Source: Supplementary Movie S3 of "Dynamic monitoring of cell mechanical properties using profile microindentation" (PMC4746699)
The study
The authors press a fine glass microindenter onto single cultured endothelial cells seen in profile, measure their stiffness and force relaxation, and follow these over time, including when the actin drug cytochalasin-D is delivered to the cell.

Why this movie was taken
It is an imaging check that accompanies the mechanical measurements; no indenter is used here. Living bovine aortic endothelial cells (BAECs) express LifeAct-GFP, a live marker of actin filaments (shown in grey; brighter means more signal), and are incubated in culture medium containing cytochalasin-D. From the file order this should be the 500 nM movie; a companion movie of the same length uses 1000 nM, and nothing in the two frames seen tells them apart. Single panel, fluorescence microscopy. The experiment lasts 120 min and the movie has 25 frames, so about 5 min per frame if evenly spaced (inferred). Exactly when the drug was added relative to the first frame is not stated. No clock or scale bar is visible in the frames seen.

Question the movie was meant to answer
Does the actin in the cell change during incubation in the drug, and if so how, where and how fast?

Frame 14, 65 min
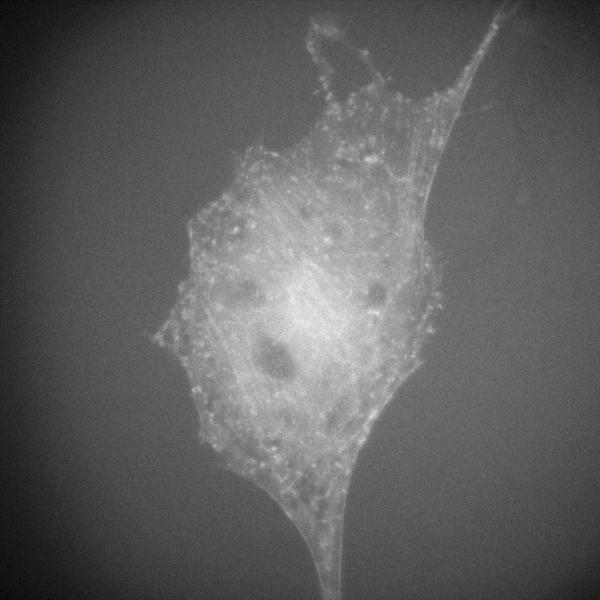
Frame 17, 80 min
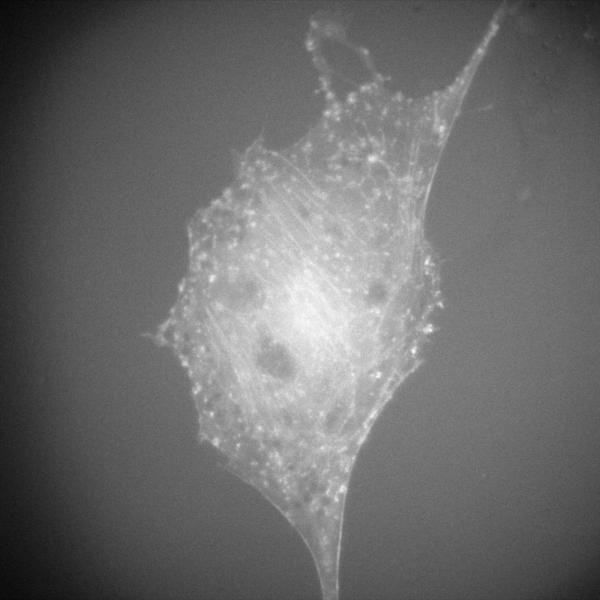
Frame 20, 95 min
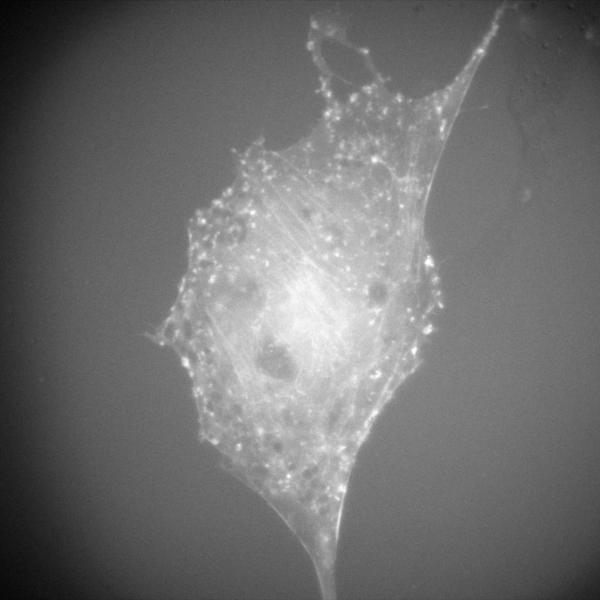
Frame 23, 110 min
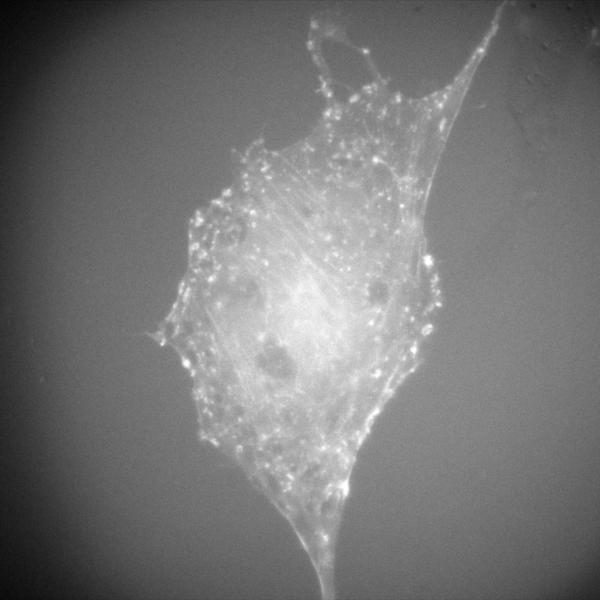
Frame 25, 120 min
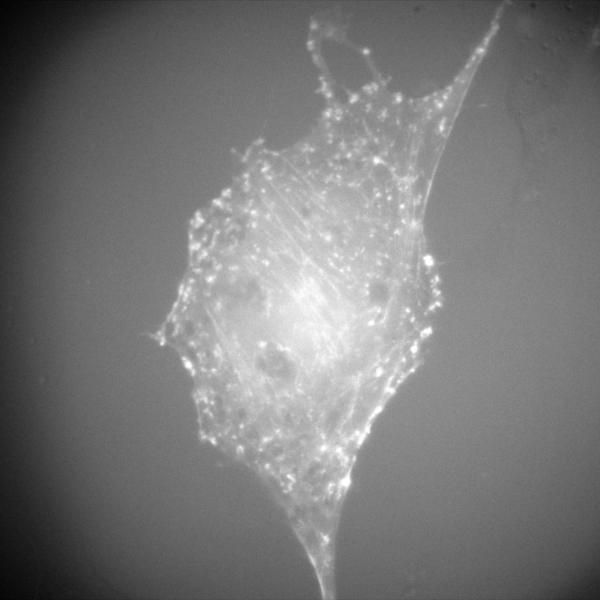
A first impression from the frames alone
Marginal cables shorten slowly and brighten toward opposite surviving ends, rather than snapping back. Seen: the right-hand cable withdraws toward the cell body from about 85 min, thickens, and becomes a knot by 110 min; the left-hand cable later fades from its upper end and brightens toward the process tip. A neighbouring focus stays put, so whole-cell drift is not the cause. Established: laser-severed stress fibres usually recoil within seconds to tens of seconds. Inference: shortening over tens of minutes is too slow for simple elastic recoil, so it may be an anchor peeling or sliding, progressive end disassembly with compaction, or contraction against strong attachments along the fibre. Brightening shows local accumulation of LifeAct but not conserved actin mass.

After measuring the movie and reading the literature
Drugged cell's edge cables slowly reel in
In a blood-vessel cell given an actin-disrupting drug, both edge cables of one long process disappear progressively from one end, over about 25 minutes (right) and at least 10 minutes (left), while the remaining part brightens, at the cell body on the right and toward the process tip on the left.

In this drug-treated endothelial cell, 2 of 2 marginal actin cables of the lower process are lost from one end while the remainder brightens. They do so in opposite directions. The cause is untested: there is no myosin, adhesion, force or untreated time-lapse, and a mass-balance test did not support pure gathering.

On the right, the free end moves toward the cell body from y = 570 px at 85 min to 500 px at 110 min, 2.78 px/min, roughly 0.5 um/min using an eye-matched Fig. 8 scale. The shaft brightens and ends as a knot. On the left, a bright front moves toward the process tip at about 1.8 px/min, in three frames only. Drift is negligible. The neighbouring focus stays and the opposite edge sharpens while the right one empties, which speaks against defocus. The process edge caves in as the right cable goes, which fits loss of a tension-bearing cable (inference). A cable of the upper process does not withdraw.

Two tests went partly against a simple reading. Unnormalised, the lower right margin loses about 5,050 units from 95 to 105 min while the upper gains about 4,230; after normalising to the cell centre, the loss is about 3,130 and the gain about 6,220. New LifeAct accumulation therefore contributes. And although the right front fits a line to 110 min, it slows at the last step, so constant speed is not a rule.

In the companion movie S2, 1 of 3 marginal bands withdraws over about 25-30 min at 1-min sampling, decelerating, without a one-frame snap; the other two persist. Pooled, this is 3 of 6 cables in 2 of 2 cells.

Single peripheral fibres relax in about 2.3 s, and laser-cut fibres are followed for 80 s, so these withdrawals are far slower than passive recoil. I favour failure at one end followed by slow shortening against drag or attachments (about 50%). Disassembly with separate assembly, or a sliding anchor, stays open. A first small snap could be missed at the border or between frames.

The paper reports disrupted bundles and peripheral aggregates; Fig. 8 gives two endpoints cropped at the process base, Fig. 7 only mechanics. Fig. 8 labels this same-looking cell 1000 nM, the movie legend 500 nM. Cytochalasin collapse of bundles into patches is known; what is left as new is the tracked end-on withdrawal of individual marginal cables.

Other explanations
1. End disassembly with separate actin assembly at the knot (about 25%). For: normalised gain is about twice the loss; foci elsewhere grow at the same time. Against: the shaft itself brightens behind a continuous moving front.
2. Anchor peeling or sliding along the process (about 20%). For: slow movement, process narrows. Against: the membrane process and its mid-line focus stay. No adhesion marker, so it is open and may coexist with the best explanation.
3. Focus or drift (about 3%). For: frame-wide steps and a softer edge below the front. Against: the opposite edge of the same process sharpens (ridge 11 to 29) and the neighbouring focus remains. No z-stack.
4. Fast recoil missed between frames as the full account (about 2%). Against: six or more successive right-front positions, and 1-min sampling in S2. A small initial recoil remains possible.

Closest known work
Nearest opened: PMC4847871 (passages): cytochalasin B turns fibroblast stress fibres into actin patches within 30 min; it cites Verkhovsky 1997 (not opened) for filaments converging on a myosin II core. Same: bundles become compact foci. Left as new: end-on withdrawal followed along single marginal cables, with direction and rate.
PMC4559901 (passages): laser-cut stress fibres followed every 2 s for 80 s, exponential fits; differs in abrupt cutting without the drug.
PMC4812326 (passages): single peripheral fibres relax with tau about 2.3 s; edge curvature reflects line tension; no cytochalasin passage found.
PMC4714978 (passages): ablated ventral fibres retract and grow from adhesions at about 0.23 um/min; opposite process.
PMC7693753 (passages): stress-fibre loss over about 120 min in a ROCK inhibitor; no end-on knot in passages read.
PMC1440757: tried, not open.

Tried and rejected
Near-equal transfer of signal on the right was rejected as robust evidence: it does not survive normalisation to the cell centre. Constant speed was rejected as a general rule: the right cable slows at its last step and S2 decelerates. The first edge trackers failed in parts (a check right at 105-120 min; checks left at 90-105 min) and were replaced with direct images. Left-cable mass balance is untestable because all segments step up at 105-110 min (26.7k to 33.9k). S2 threshold tip speeds were noisy (steps to 62 px) and replaced by a half-level front, whose first frame (281) is a seed error. S2 has no scale, so no physical rate is given. Ten title/abstract searches found no matching report; absence there is weak evidence.

